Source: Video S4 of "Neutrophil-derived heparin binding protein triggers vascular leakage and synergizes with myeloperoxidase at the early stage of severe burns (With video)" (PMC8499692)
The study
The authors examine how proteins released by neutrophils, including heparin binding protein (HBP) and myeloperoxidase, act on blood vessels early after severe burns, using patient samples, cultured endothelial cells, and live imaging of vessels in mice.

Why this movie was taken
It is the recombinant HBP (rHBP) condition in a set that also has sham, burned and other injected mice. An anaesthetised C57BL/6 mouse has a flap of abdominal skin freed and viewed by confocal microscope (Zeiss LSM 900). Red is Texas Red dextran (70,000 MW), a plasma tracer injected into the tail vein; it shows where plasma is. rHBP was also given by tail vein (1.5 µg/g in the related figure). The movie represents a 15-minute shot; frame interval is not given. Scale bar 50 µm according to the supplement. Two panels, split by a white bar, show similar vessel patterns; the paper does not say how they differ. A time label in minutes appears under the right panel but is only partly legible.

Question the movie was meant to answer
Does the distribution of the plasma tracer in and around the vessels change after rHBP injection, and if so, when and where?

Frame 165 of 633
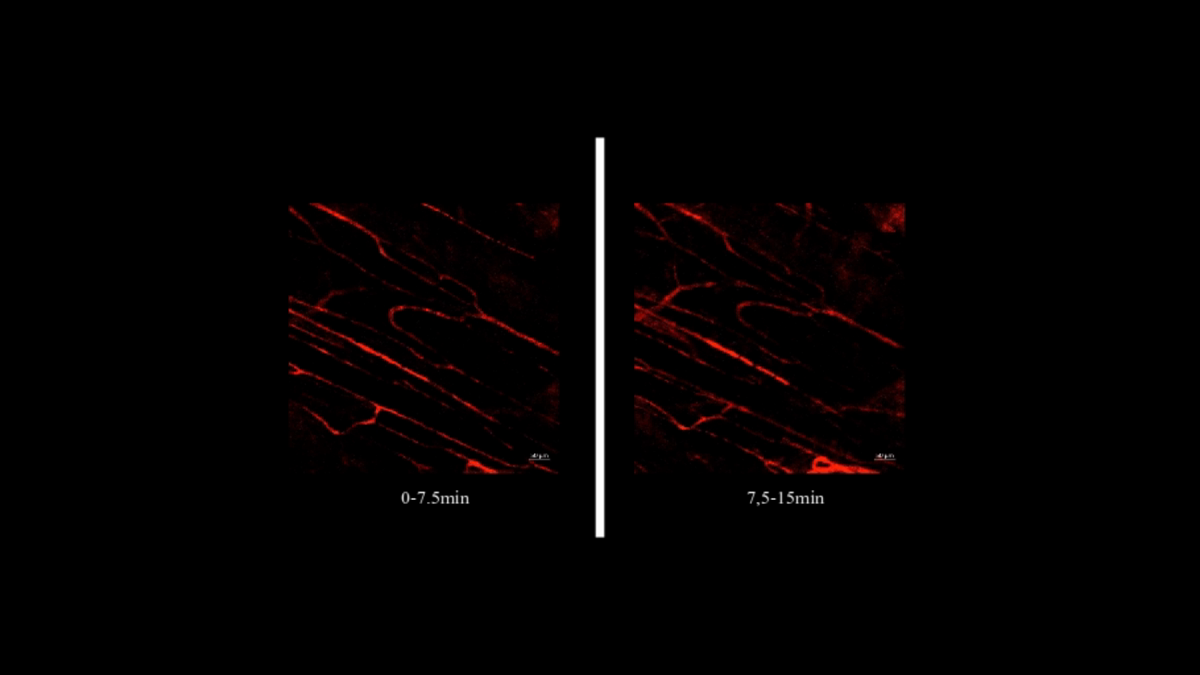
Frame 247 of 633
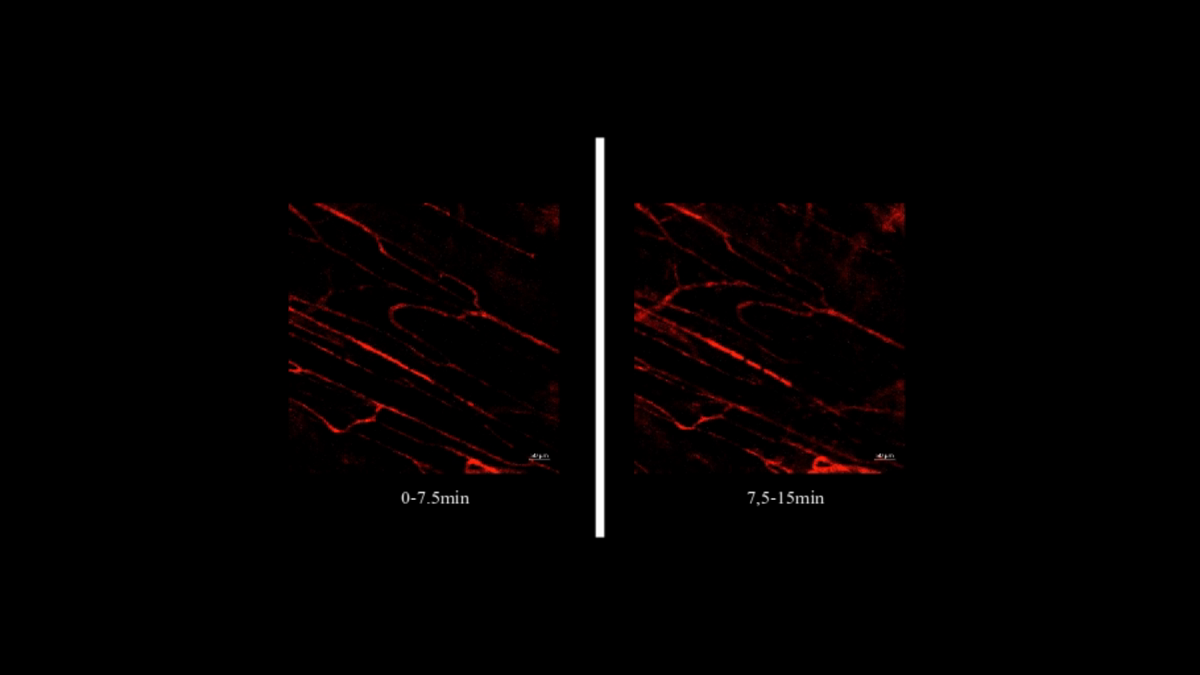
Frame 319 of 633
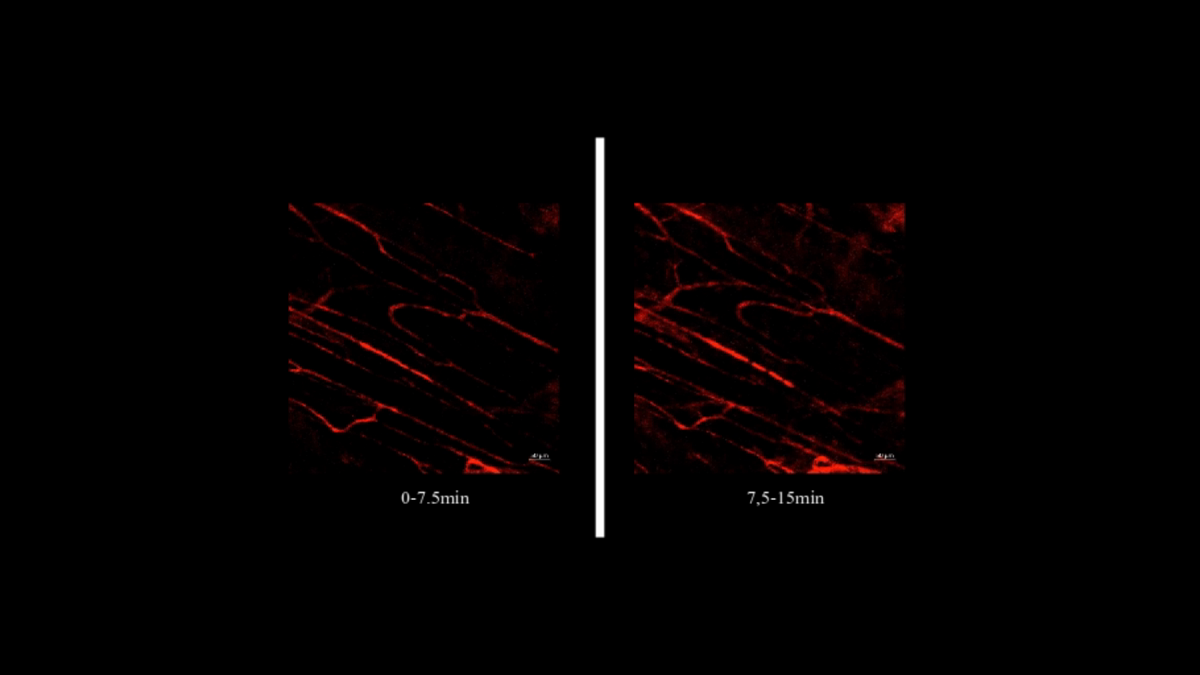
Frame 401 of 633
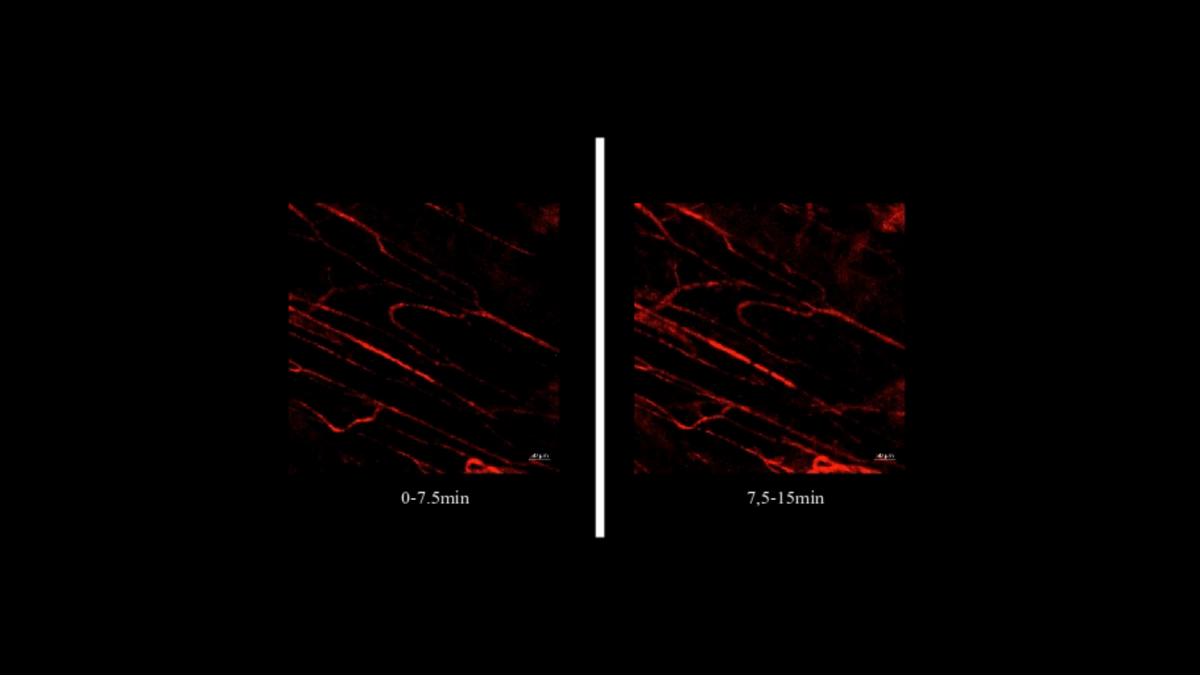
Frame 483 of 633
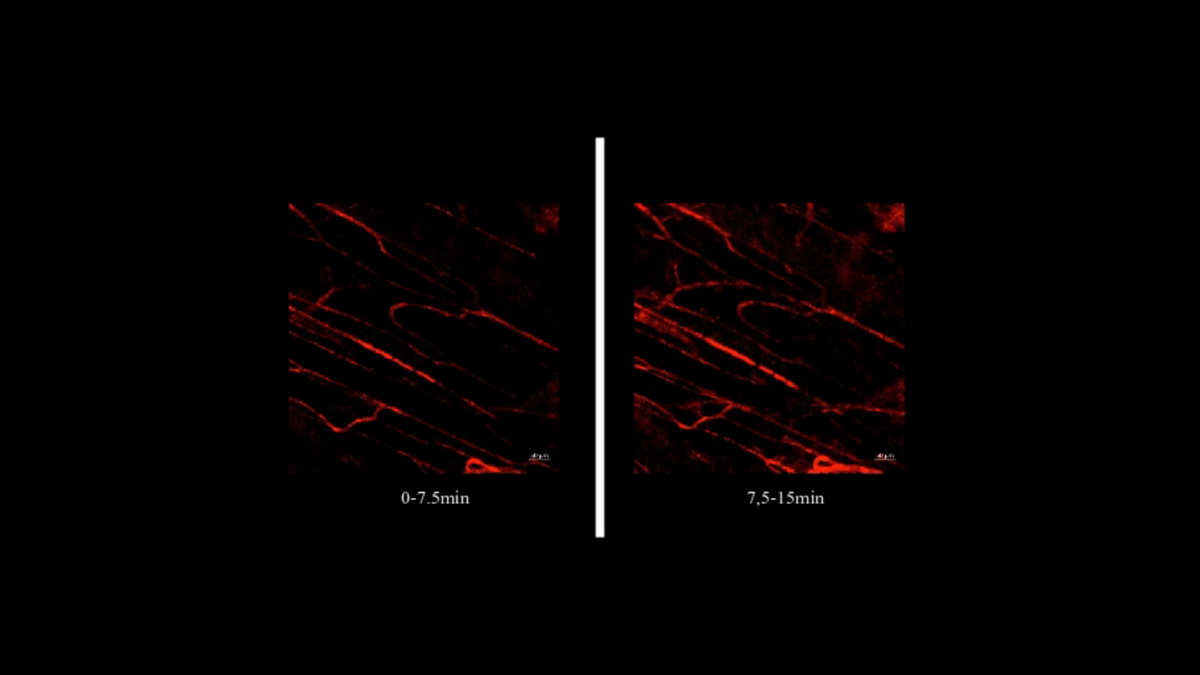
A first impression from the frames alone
Cells creep toward a slower-moving plasma end, as in an accidental Landis micro-occlusion assay of wall filtration. Seen: dark gaps hold still, then creep in one direction for minutes (notes: about 70 µm in 5.7 min, about 0.2 µm/s) while the far end of the plasma column advances more slowly and the lumen beyond it is dim. Established: in the Landis method, cells in a blocked capillary move toward the block because water filters out through the wall, and their speed falls with distance to the block. Inference: if this capillary is plugged downstream, the gaps closing on the column end report water loss through the endothelium, a barrier change that 70 kDa dextran could miss. Retained dextran would also be concentrated, which could help explain why this lumen is the brightest. Plasma seeping past a leaky plug or into a side branch would also let the gaps close on the end. Neither a block nor a link to rHBP is shown.

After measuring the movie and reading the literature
Blood cells creep and bunch in stalled capillary
In one nearly stopped capillary of one mouse, dark gaps that are probably blood cells creep forward and bunch behind a slower plasma edge, moving in step (once even backward) with a neighbouring capillary; similar creep in an untreated control mouse means it cannot be credited to the injected protein, and water loss through the vessel wall is neither shown nor excluded.

What cannot be tested comes first: there is no pressure reading, no deliberate block, no labelled cell and no vehicle mouse, and the bunching was measured in one capillary.

The first reader saw dark gaps in the brightest capillary hold still, then creep toward a slower plasma end. That is real. All three tracked gaps and the column end stand almost still until about file frame 150, then move one way. The two upstream gaps travel at 0.19 and 0.18 um/s, the third at 0.12 and the end at 0.10. Surrounding tissue is nearly still, and the pattern changes smoothly between images, so neither drift nor aliased fast flow explains it.

The proposed reading was an accidental Landis assay, in which cells advance because water leaves through the wall of a blocked capillary. In the established method the block is verified and the pressure known. If the wall filtered evenly and cells sealed the lumen, every plasma compartment should shrink. One of three does not: the A-B spacing ends at 1.03 of its start, B-C at 0.60, C-E at 0.75. In the first half it is the middle compartment that holds. The gaps once move backward and the train re-opens. Their forward and backward motion is matched by the adjacent parallel capillary (signed r 0.87-0.90; 0.84-0.87 without the two largest bursts), but not comparably by six other vessels. This favours shared pressure or mechanical changes acting on nearly stopped blood, with plasma slipping past cells; that cause is inferred.

Some measurements go against this. The whole train shortens from 128 to 96 um, and only 28% of that falls in the two bursts, although 59% of the B-C loss does. No side exit is visible. A dark control strip and one distant vessel show weak correlations, so a small common image component exists. A gradual contribution from water loss is therefore not excluded. Brightness cannot decide it, because the whole panel brightens.

In the sham movie, without rHBP, a capillary also creeps slowly, and so does a vessel in the rMPO movie: two of five movies opened. Creep therefore does not need rHBP. Speed in the sham capillary rises at one end; lumen width alone does not explain that, so it is open there too.

The paper uses this movie only for leakage, and the figures and passages I saw do not mention stalled capillaries. Stopped capillaries in exteriorised muscle are ordinary. Verdict: observation confirmed; filtration reading possible but weak; no link to rHBP.

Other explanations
1. Landis-type water filtration behind a block: about 25% as main cause of the shortening. For: steady A-E loss; left-panel closing faster when the segment is longer; implied flux about 1e-7 cm/s with an assumed 2.5 um radius (inference). Against: 1 of 3 compartments does not shrink although even filtration at the A-E rate predicts 23% loss; reversal; synchrony with a neighbour (though a shared inflow pressure could also modulate filtration, it would not explain backward motion); the end is not fixed; no block verified.
2. Omitted frames at jumps, about 5%: jumps spread over several images, image differences and panel mean ordinary there, one move backward.
3. Tissue drift: about 2%. A small focus contribution to the end advance is possible; a weak common component exists in a check but is far smaller than the gap motion.
4. Aliased fast flow: <2%; residual pattern correlates 0.96 between neighbouring images and decays smoothly.
5. rHBP effect: not testable; creep also occurs in sham (1 capillary), and there is no vehicle control for this movie.

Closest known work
Nearest: PMC4425974 (opened), modified Landis technique in frog capillaries: marker red-cell speed behind a deliberate occlusion gives Jv/S. Same: cells approach a blocked end. Differs: cannulated at known pressure, verified occlusion, seconds not minutes. PMC6709418 (opened): the same in rat venules with a glass-rod block. PMC8087980 (opened): about 85% of resting rat muscle capillaries flow continuously, so stopped capillaries in exteriorised muscle are ordinary; no creep measured. PMC13681361, PMC8754422, PMC8962364 (capillary stalling; listed in a check, not opened). What is left as new is small: a measured minute-scale creep and uneven bunching in one spontaneously stalled capillary, in step with one neighbour. Searches were limited to keyword matches in open papers.

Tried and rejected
Drift by global and local registration: rejected. A step finder on neighbours gave no peaks in the parallel capillary; change energy and then signed displacement with positive control, dark-strip control and bursts removed did. Claim that motion is mostly jerky: withdrawn for the whole train (28%), kept for B-C (59%). Claim that sham speed differences are explained by taper: not supported; sham width is 6 px at x=60-200 with about 0.1-0.4 px/image and 5-5.5 px at x=540-580 with 0.6-1.0, so width alone does not explain the rise; filtration or a branch there stays open. Main-capillary width 3.6-5.4 px, near resolution, unhelpful. Dextran concentration: inconclusive because everything brightens. Early left-panel tracks (before kept 115) swapped features and were not used.

